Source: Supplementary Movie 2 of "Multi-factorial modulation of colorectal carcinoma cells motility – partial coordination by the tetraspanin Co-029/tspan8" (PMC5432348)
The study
The authors film Isreco1 human colon carcinoma cells on collagen I, track single cells, and test how mycoplasma status, Toll-like receptor 2 (TLR2) signalling, integrins, EGFR, CD44 and the tetraspanin Co-029 bear on 2D migration.

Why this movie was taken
To compare mycoplasma-free Isreco1 cells on collagen I with the TLR2 ligand PGN (peptidoglycan; left panel) and without it (right panel). If this is Movie 1 instead, the panels are as given above. Phase contrast, no fluorescent marker; grey levels are optical contrast only. Methods: x200 magnification, one image every 15 min for 24 h. The partly cropped clock at bottom right runs from zero to what appears to be one day. No scale bar.

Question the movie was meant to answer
How do cell shape, movement and spacing compare between the two panels over the recording?

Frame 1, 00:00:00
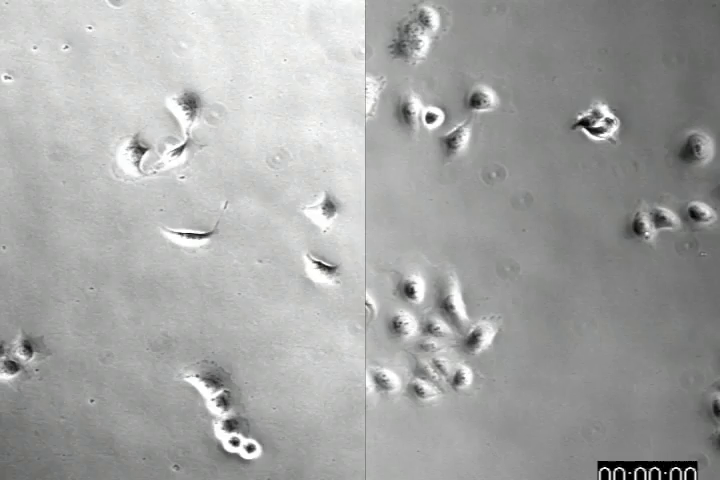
These Isreco1 colon carcinoma cells crawl on collagen I, which they grip mainly through collagen-binding integrins. In crawling epithelial cells generally, actin polymerisation pushes a thin lamellipodium forward, new adhesions anchor it, and myosin contraction retracts the rear, while cell-cell adhesion tends to hold neighbours in islands. The experiment asks whether TLR2, a receptor for bacterial lipoproteins and, as used here, PGN (in the authors' caption, a mycoplasma membrane lipopeptide), tips that balance toward migration. The left panel is probably the PGN-treated culture and the right its untreated control; if this is Movie 1, they are infected and mycoplasma-cleared cells.

At clock zero, several left-panel cells already look polarised: some are crescents or fans with a broad spread side, and one is a thin arc with a fine trailing process, probably a retraction fibre. Others still touch in a small trio or a short chain, which ends in two round, bright cells that may be a recently divided pair or poorly attached. On the right, most cells are compact ovals, and about ten form a loose island with thin margins between the thicker cell bodies; a few are elongated. One small, smoothly round cell is probably in mitosis, and a ragged, bright body holding several dark centres is probably a clump of weakly spread cells. The shape difference therefore precedes the recording, perhaps through earlier exposure, but one frame cannot show speed, and starting density also differs.

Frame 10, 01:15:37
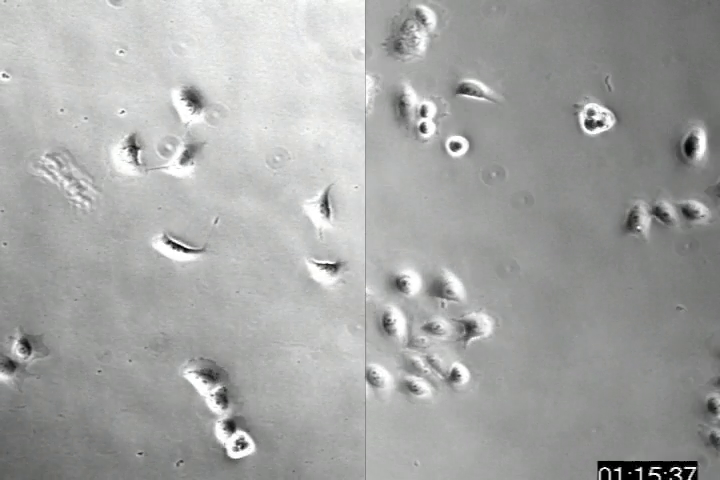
Over this first 75 minutes, the cells in both panels mainly remodel contacts and shape, with little net travel. In the left trio, the upper cell separates from its neighbour, while the other two stay joined by a thin strand, probably a stretched contact or retraction fibre. The crescent cell thickens and shifts by less than half its own length, and the tip of its fine process is dragged along by about the same distance, so that process is tethered to the cell but grips the collagen only weakly. The two bright cells ending the chain jostle and then pack into one outline that still holds several dark bodies, as expected of poorly spread cells that adhere to each other more than to the collagen.

On the right, the round mitotic cell divides between about 15 and 30 minutes, and its daughters extend thin margins by one hour. Its spindle-shaped neighbour then loses a contact and rounds up, probably entering mitosis, while its former partner elongates and moves away with a tail. An island cell also retracts its link, yet the island largely holds together. A speed difference between panels is not yet evident.

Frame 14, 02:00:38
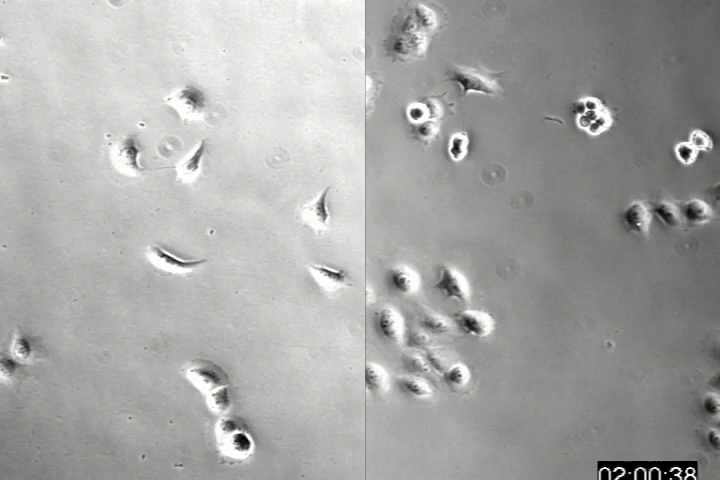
Cell division now dominates the right panel, while the left panel mostly continues slow polarised crawling. On the right, the isolated oval Isreco1 cell rounds up by 01:30 and has split in two by 02:00, as cells do when mitosis dismantles their spread adhesions and stiffens the cortex. The former spindle cell stays round until 01:45, then elongates with a narrowing waist, supporting mitosis and probably marking early cytokinesis. Beside the earlier daughters, which keep flattening, the elongated cell rounds up too. The ragged bright body becomes a rosette of about five or six small lobes, as expected of a clump of loosely attached cells.

On the left, the crescent advances by a fraction of its length. Its fine process is no longer traceable by 02:00, and the process's tip, which had followed the cell, has almost stopped, so the link has probably broken. The strand in the trio thins as one cell tapers. The packed end of the chain stays bright with a dense centre but pushes out a thin, ragged margin from about 01:30, so these cells are beginning to spread rather than entering mitosis.

The island holds together, and neither panel shows a clear migration advantage yet.

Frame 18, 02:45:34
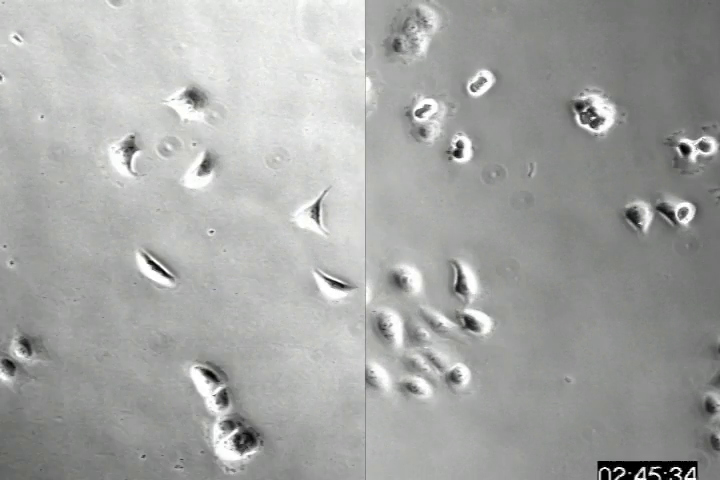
The two cultures diverge in what their Isreco1 cells are doing: the left cells consolidate polarity, while many right cells are dividing. On the left, the crescent retracts its tail by 02:15 and advances broad side first, still by less than its own length, leaving the broken tip of its process fixed on the collagen. The trio's last strand is lost as the tapered cell broadens into a fan. Two neighbours sharpen into wide-fronted cells with smooth, concave rears, as expected where actomyosin tension shortens the back. The bright end of the chain flattens without a furrow, and a boundary appears within it, as expected of several cells spreading together.

On the right, the tailed cell rounds by 02:30 and elongates by 02:45 with a dense central band, probably at anaphase. The cell beside the earlier daughters, round since 01:45, is already elongated with two dark masses by 02:30, and the former spindle cell has cleaved by 02:15. An older daughter pair extends ragged lamellae while still joined, probably by a midbody bridge, and a cell in the short row rounds up. One island cell becomes crescent-shaped, so this shape is not exclusive to the left. The lobed clump gains a thin, spiky margin, so it is attaching rather than dying.

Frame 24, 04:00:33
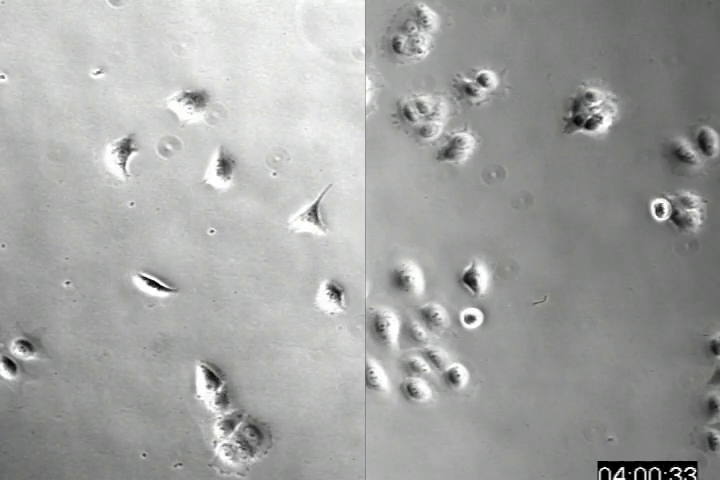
The right-hand Isreco1 cells keep cycling through rounding, division and respreading, while the left-hand cells remodel polarity with little net travel. On the right, the rounded short-row cell divides by 03:00 and the tailed cell by 03:15. The daughters push out ragged margins within an hour, presumably rebuilding integrin adhesions. Most stay beside their sisters or neighbours, so division feeds small clusters. Another short-row cell rounds from 03:15 and an island cell by 03:30; both are still undivided, probably in mitosis. The island cell's stretched neighbour recoils to an oval after their link is lost. The older pair flattens into two smooth ovals, and the lobed clump resolves into several flattening cells.

On the left, one fan-shaped cell moves about half a length, drawing out a tail and retracting it by 04:00. The lower crescent creeps broad side first, but the one nearest the other panel becomes compact, so polarity is reversible. The end of the chain flattens into several cells with a bright boundary between them, so its members have traded a rounded clump for a spread, cohesive sheet.

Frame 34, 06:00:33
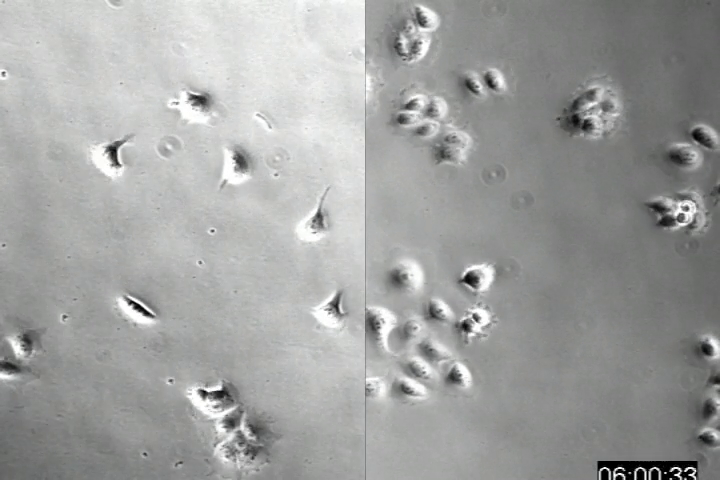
Division is no longer confined to the right panel: the upper Isreco1 cell of the left chain rounds by 04:30, contains two bodies by 05:00 and respreads as a joined pair by 06:00. Left-hand cells are therefore also cycling, so the earlier contrast in division may partly reflect chance timing among few cells.

On the right, both rounded cells prove mitotic. The short-row cell divides by 04:15 and the island cell by 04:45; their daughters regain ragged margins, presumably rebuilding adhesions. A short-row neighbour rounds by 05:30 and is double by 06:00. An older pair becomes two separate smooth ovals, yet stays side by side, and the island holds together.

The left crescent travels roughly half its length, broad side first, while the compact cell nearest the right panel regains a concave rear. Another cell narrows but keeps its tail, suggesting a persistent rear adhesion. Directed crawling is now clearer on the left, though still slow.

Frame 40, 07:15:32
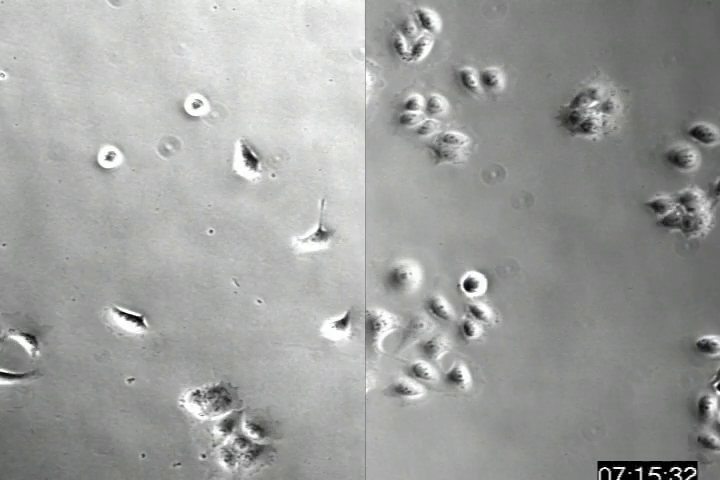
Mitosis-like rounding now interrupts crawling on the left: two isolated Isreco1 cells give up their polarity. The concave-rear cell pulls in its horn and is round by 06:30, and the ragged upper cell follows by 06:45. Their smooth outlines and fixed positions suggest mitotic disassembly of adhesions and cortical stiffening, but neither has divided, so detachment or death remains possible.

The other single cells on the left keep creeping. The tailed cell widens its front and advances by less than its length while its tail stays anchored. The cell nearest the right panel draws in its rear, and another loses its basal spike by 07:15. At the left edge, two touching cells bow apart around a growing gap, and their facing tips have separated by 07:15, probably under opposed traction. The chain's new pair flattens into a granular sheet.

On the right, the island's latest daughters respread as adjacent ovals, and the angular cell beside them rounds within the last 15 minutes. The short row's bright round pair flattens into its neighbours, completing its division. Clusters stay put, so the left's advantage is still modest.

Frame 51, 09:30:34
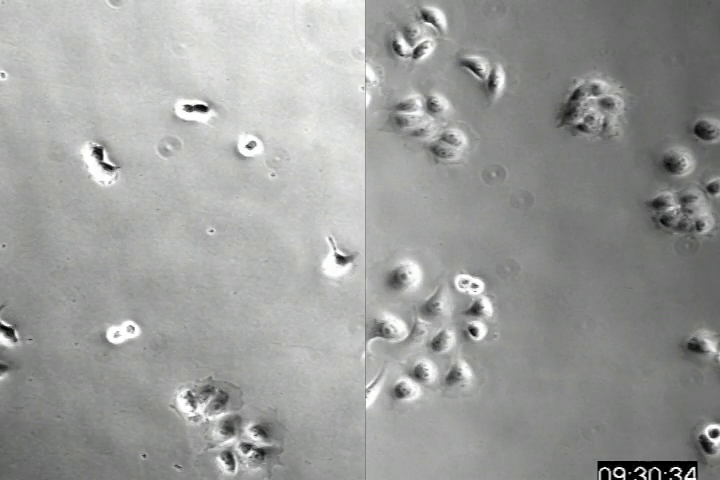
Mitosis now takes over most of the isolated left-hand Isreco1 cells, so their crawling pauses through division rather than through detachment or death. The former concave-rear cell is double by 08:00, and its daughters are respreading as a joined, ragged pair by 09:00. The upper cell begins to elongate at 08:30, holds two bodies by 08:45 and is flattening at 09:30, about two hours after it rounded. The lower crescent loses its polarity and rounds by 08:30, then is double by 09:30. The elongated cell near the upper pair keeps a spindle shape until 09:15 and is round by 09:30, possibly entering mitosis too.

Cells not rounding keep moving: the tailed cell advances by up to a body length, shortening its tail as its rear adhesion probably yields, and the cell nearest the right panel crawls out of view.

On the right, the rounded angular cell divides only by 09:15, after about two hours. An older sister pair becomes curved and elongated yet remains adjacent, while clusters hold their positions. Left-hand cells therefore disperse more, although division occurs in both cultures.

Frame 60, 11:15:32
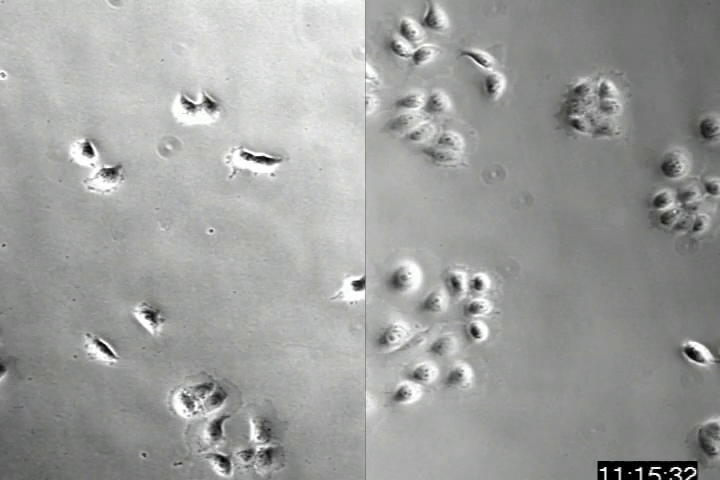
Daughter cells on the left now start to separate and repolarise, whereas those on the right settle beside their neighbours. The lower left pair puts out ragged margins by 09:45, is joined only by a thin bridge, probably a midbody, by 10:15–10:30, and by 10:45 has become two separate, elongated cells. Opposed traction from the two respreading daughters probably helped break the link. The round former spindle cell divides by 10:00, confirming mitosis, but its daughters respread as one elongated pair. The other two left pairs also remain in contact, one by only a narrow junction, so sister separation varies.

The left tailed cell withdraws its long process by 10:00 and reaches the panel edge. Within the lower left cluster, a wide gap springs open between 10:30 and 10:45, its cells remaining linked around it. Opening that fast suggests that a contact already under tension gave way and the cells recoiled.

On the right, the new daughters flatten into adjacent ovals by about 10:30. The older sisters stay in contact despite one becoming thin and curved, and the islands barely move.

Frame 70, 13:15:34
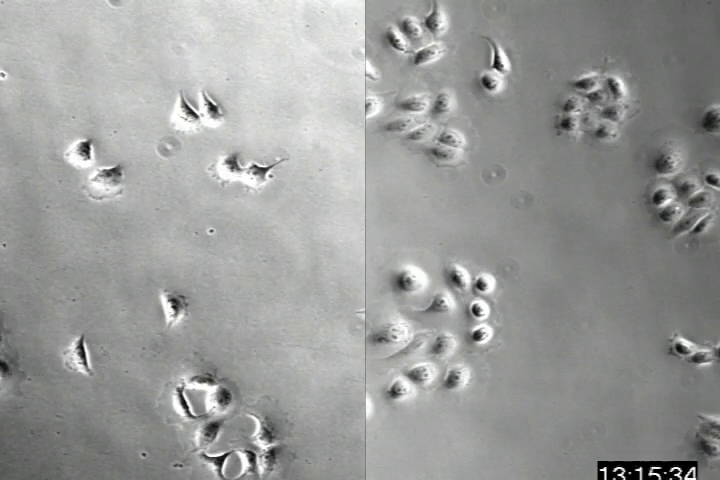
Left-hand Isreco1 daughters now turn repolarisation into dispersal. The lower two, parted by 10:45, crawl in opposite directions, nearly doubling their spacing; each has a ragged, spread front facing outward and a straight rear facing its sister, probably with Rac-driven protrusion ahead and actomyosin tension behind. The left pair's narrow junction gives way by about 12:15. The former spindle cell's daughters resolve into two bodies but stay linked, and the upper pair deepens its cleft without moving apart. The formerly tailed cell crawls out of view by about 12:45.

In the lower left cluster, cells hollow out into rings: beside the first gap, clefts among the upper cells and between two lower cells widen into two further holes by 12:45 and enlarge by 13:15. Outward traction probably stretches the group while peripheral junctions hold.

On the right, an isolated cell rounds by 11:30 and divides by 12:00, its daughters staying linked. The curved older sister swings round its partner without leaving it. The former lobed clump has flattened into a compact upper island of seven or eight cells, which loosens slightly but holds, so the left's dispersal advantage is clearer.

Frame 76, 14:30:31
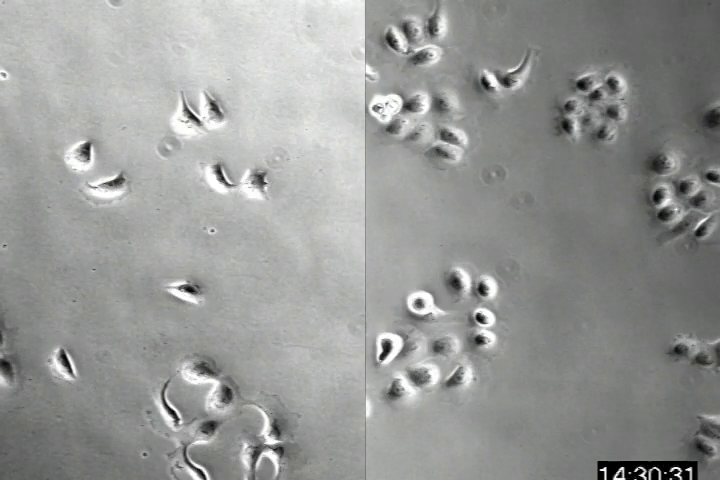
Traction is now breaking open the lower left cluster of Isreco1 cells. The wall between two of the lower gaps thins to a dotted strand at 13:45 and is gone by 14:00, merging them. In the upper ring, the outer cell stretches into a thin arc whose end links are barely traceable by 14:30. Rear tension probably exceeds the strength of some cell-cell contacts while others thin without clearly breaking.

The left's lower daughters keep diverging. One steadily creeps farther outward, while the other turns, narrows and moves away. In the upper two pairs, one cell becomes a crescent with its concave rear toward its sister, and the former spindle cell's daughters now share only a narrow bridge. The topmost pair hardly moves.

On the right, two broad cells in the lower cluster contract abruptly between 14:00 and 14:30, one becoming smoothly round and bright with a short tail. They are probably entering mitosis, although a contraction this fast could also mean detachment. A spread cell at the panel edge contracts over the same half hour into a lobed, bright body, perhaps a clump or a dying cell. The curved sister again swings beside its partner without leaving, and the compact island holds.

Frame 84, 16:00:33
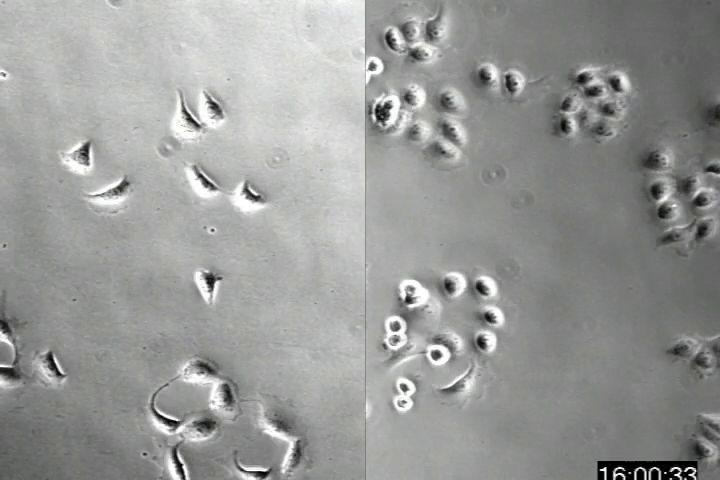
Mitosis explains the bright rounded cells in the right's lower cluster. The cell nearest the left panel becomes smoothly round by 14:45 and double by 15:30. The one that had rounded first looks lobed at 15:00, then double by 15:30. A third rounds by 15:15 and is double by 16:00, and another rounds by 15:45. Their shedding of adhesions probably loosens the cluster, while a neighbour spreads into a broad fan. The lobed body higher up becomes dense and granular without clear daughters, so death remains possible there. The curved sister retracts its tail and becomes oval beside its partner, and the compact island holds.

On the left, the former spindle cell's daughters lengthen their bridge to a thread as the ragged one gains a broad front and concave rear. The lower daughters keep repolarising as they creep. The upper ring's arc stays linked at both ends, its upper link drawn into a fine arm, so junctions there withstand traction for now, while the lower, open ring widens.

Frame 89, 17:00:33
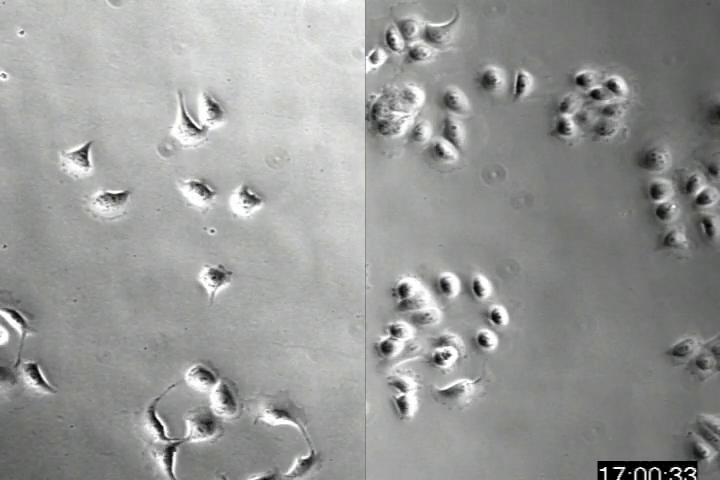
Opposed traction separates sister cells on the left, while most dividing cells on the right respread in place. The thread between the former spindle cell's daughters is lost by about 16:30; by 17:00 they are separate, and the crescent-shaped sister has become a rounder, ragged cell. The left pair's lower crescent pulls in its horn by 16:45 while keeping a broad front. In the upper ring, the arc cell's upper link thins to a fine strand yet holds, and the lower ring widens further as its cells draw out a long, curved connection.

On the right, the last round cell of the lower cluster divides by 16:15. The other new pairs flatten and regain ragged margins by 16:45–17:00, presumably rebuilding adhesions, without leaving the cluster. The thin sister turns its straight edge toward its partner, and a narrow gap opens, so separation occurs here too. The dense, granular body spreads into a broad, lobed mass, making the death I suggested less likely; it may be a large cell or a clump.

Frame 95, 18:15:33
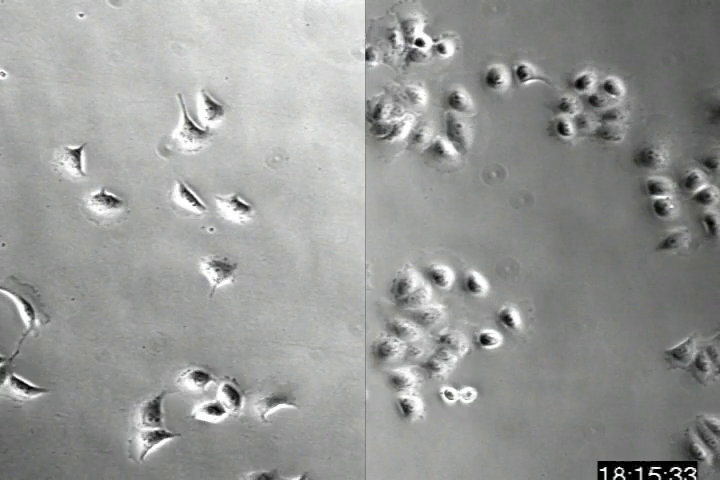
Traction now breaks the remaining links around the left's lower cluster. The arc cell of the upper ring loses its strand to the uppermost cell by about 17:15 and its contact with the inner cell by 17:30, then shortens into a wedge still touching its lower neighbour. Junctions that had borne the traction for more than three hours therefore give way within half an hour of each other. The lower ring's long connection is also gone by 17:30, and the freed cell recoils into a short crescent, as expected when stored tension is released. Three cells stay joined, so the break-up is partial. At the left edge, a cell spreads a broad, ruffled lamella opposite its concave rear, while a strand still ties it to its neighbour.

On the right, the upper cluster's tailed cell rounds by 17:15 and is double by 18:00; the lower cluster's fan cell rounds by 17:30 and is double by 18:15. Both therefore left their spread state for mitosis. Earlier daughters flatten into a granular group, the thin sister becomes rounder with a fine tail, and the compact island holds.

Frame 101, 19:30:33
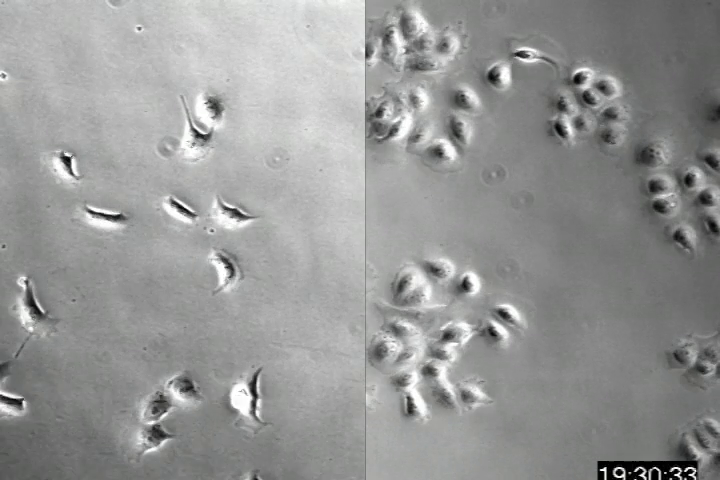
Contractile cells on the left are swapping neighbours rather than simply scattering. The lower trio breaks up by 18:45: its upper Isreco1 cell pulls away with a concave rear, then moves to the adjacent pair and makes a three-cell chain by 19:30, so lost contacts can be rebuilt. The trio's lower cell turns round and bright by 18:30 against the middle cell, and by 19:30 both are pressed against the neighbouring crescent as one bright mass. No furrow is visible, so mitosis, detachment or cells piling up all remain possible.

At the left edge, the lamella-bearing cell slowly gives up its long rear between 19:00 and 19:30, leaving a small bleb-like knob. Its strand no longer reaches the neighbour by 19:30, although a stump remains on the cell. Two isolated cells sharpen into crescents, probably as actomyosin tightens the rear.

On the right, the last two daughter pairs respread within their clusters. The thin sister instead elongates, spreads a broad thin margin and moves off its partner, so repolarisation and sister separation occur in both cultures, though the compact island holds.

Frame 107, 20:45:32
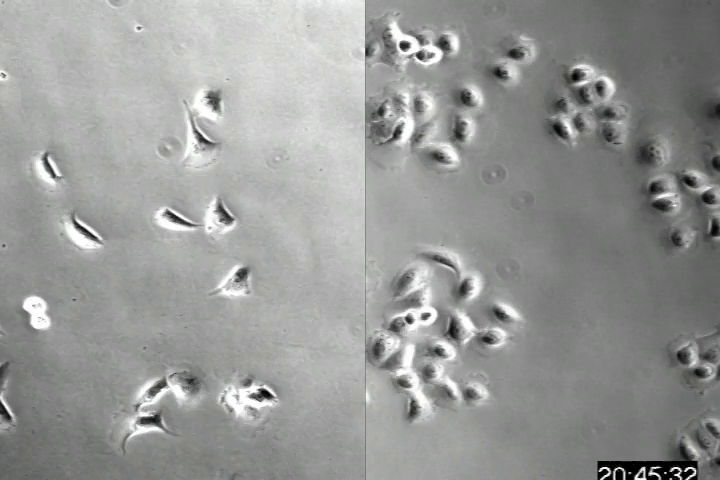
Mitosis probably explains the bright mass beside the left-hand crescent: its round cell, bright since 18:30, contains two bodies by 20:00, and the group then regains ragged margins. Because a second cell and the crescent are packed against it, the number of daughters is unclear, and cell piling adds to the brightness. The lamella-bearing Isreco1 cell also gives up its polarity and its strand, rounding by 20:00 and becoming double by 20:45, as expected when mitotic entry dismantles adhesions.

The other left-hand cells keep remodelling. One crescent turns into a fan with a fine tail by about 20:15, two others creep outward by less than a body length, and one cell's drawn-out rear now reaches its neighbour. In the three-cell chain, the lower two cells stretch into concave shapes, probably under tension.

On the right, a stretched cell in the lower cluster gathers in, rounds by 20:15 and is double by 20:45, while a neighbour becomes a crescent. Two upper-cluster cells round, and one is elongated with two dark masses by 20:45, so it at least is dividing. The thin sister shortens by 20:15 into an oval beside its partner, so the separation I reported was brief. The compact island still holds.

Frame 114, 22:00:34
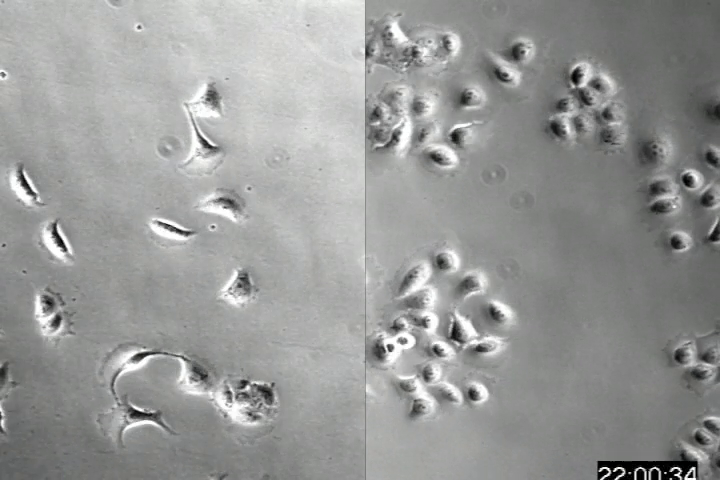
Contractile tension now draws the left's three-cell chain into a long arc without breaking it. From 21:00 its middle Isreco1 cell thins around a widening gap, then spreads a broad lamella on its convex side by 22:00, so it is probably pulling outward against its junctions. The chain's far cell meanwhile reaches the flattening post-mitotic group, another sign that contacts are remade as well as lost.

The two isolated left crescents advance broad side first by nearly a body length, the clearest directed crawling here. The drawn-out rear that reached its neighbour lets go by about 21:30, and that neighbour turns into a fan facing away. The newly divided pair respreads ragged margins but stays joined.

On the right, the upper cluster's rounded cells flatten into a granular group by 21:30, fitting completed mitosis. A lower-cluster cell rounds by 21:00 and is double by 22:00, while the nearby crescent shortens to an oval. One upper cell becomes thin and curved, but the compact island holds.

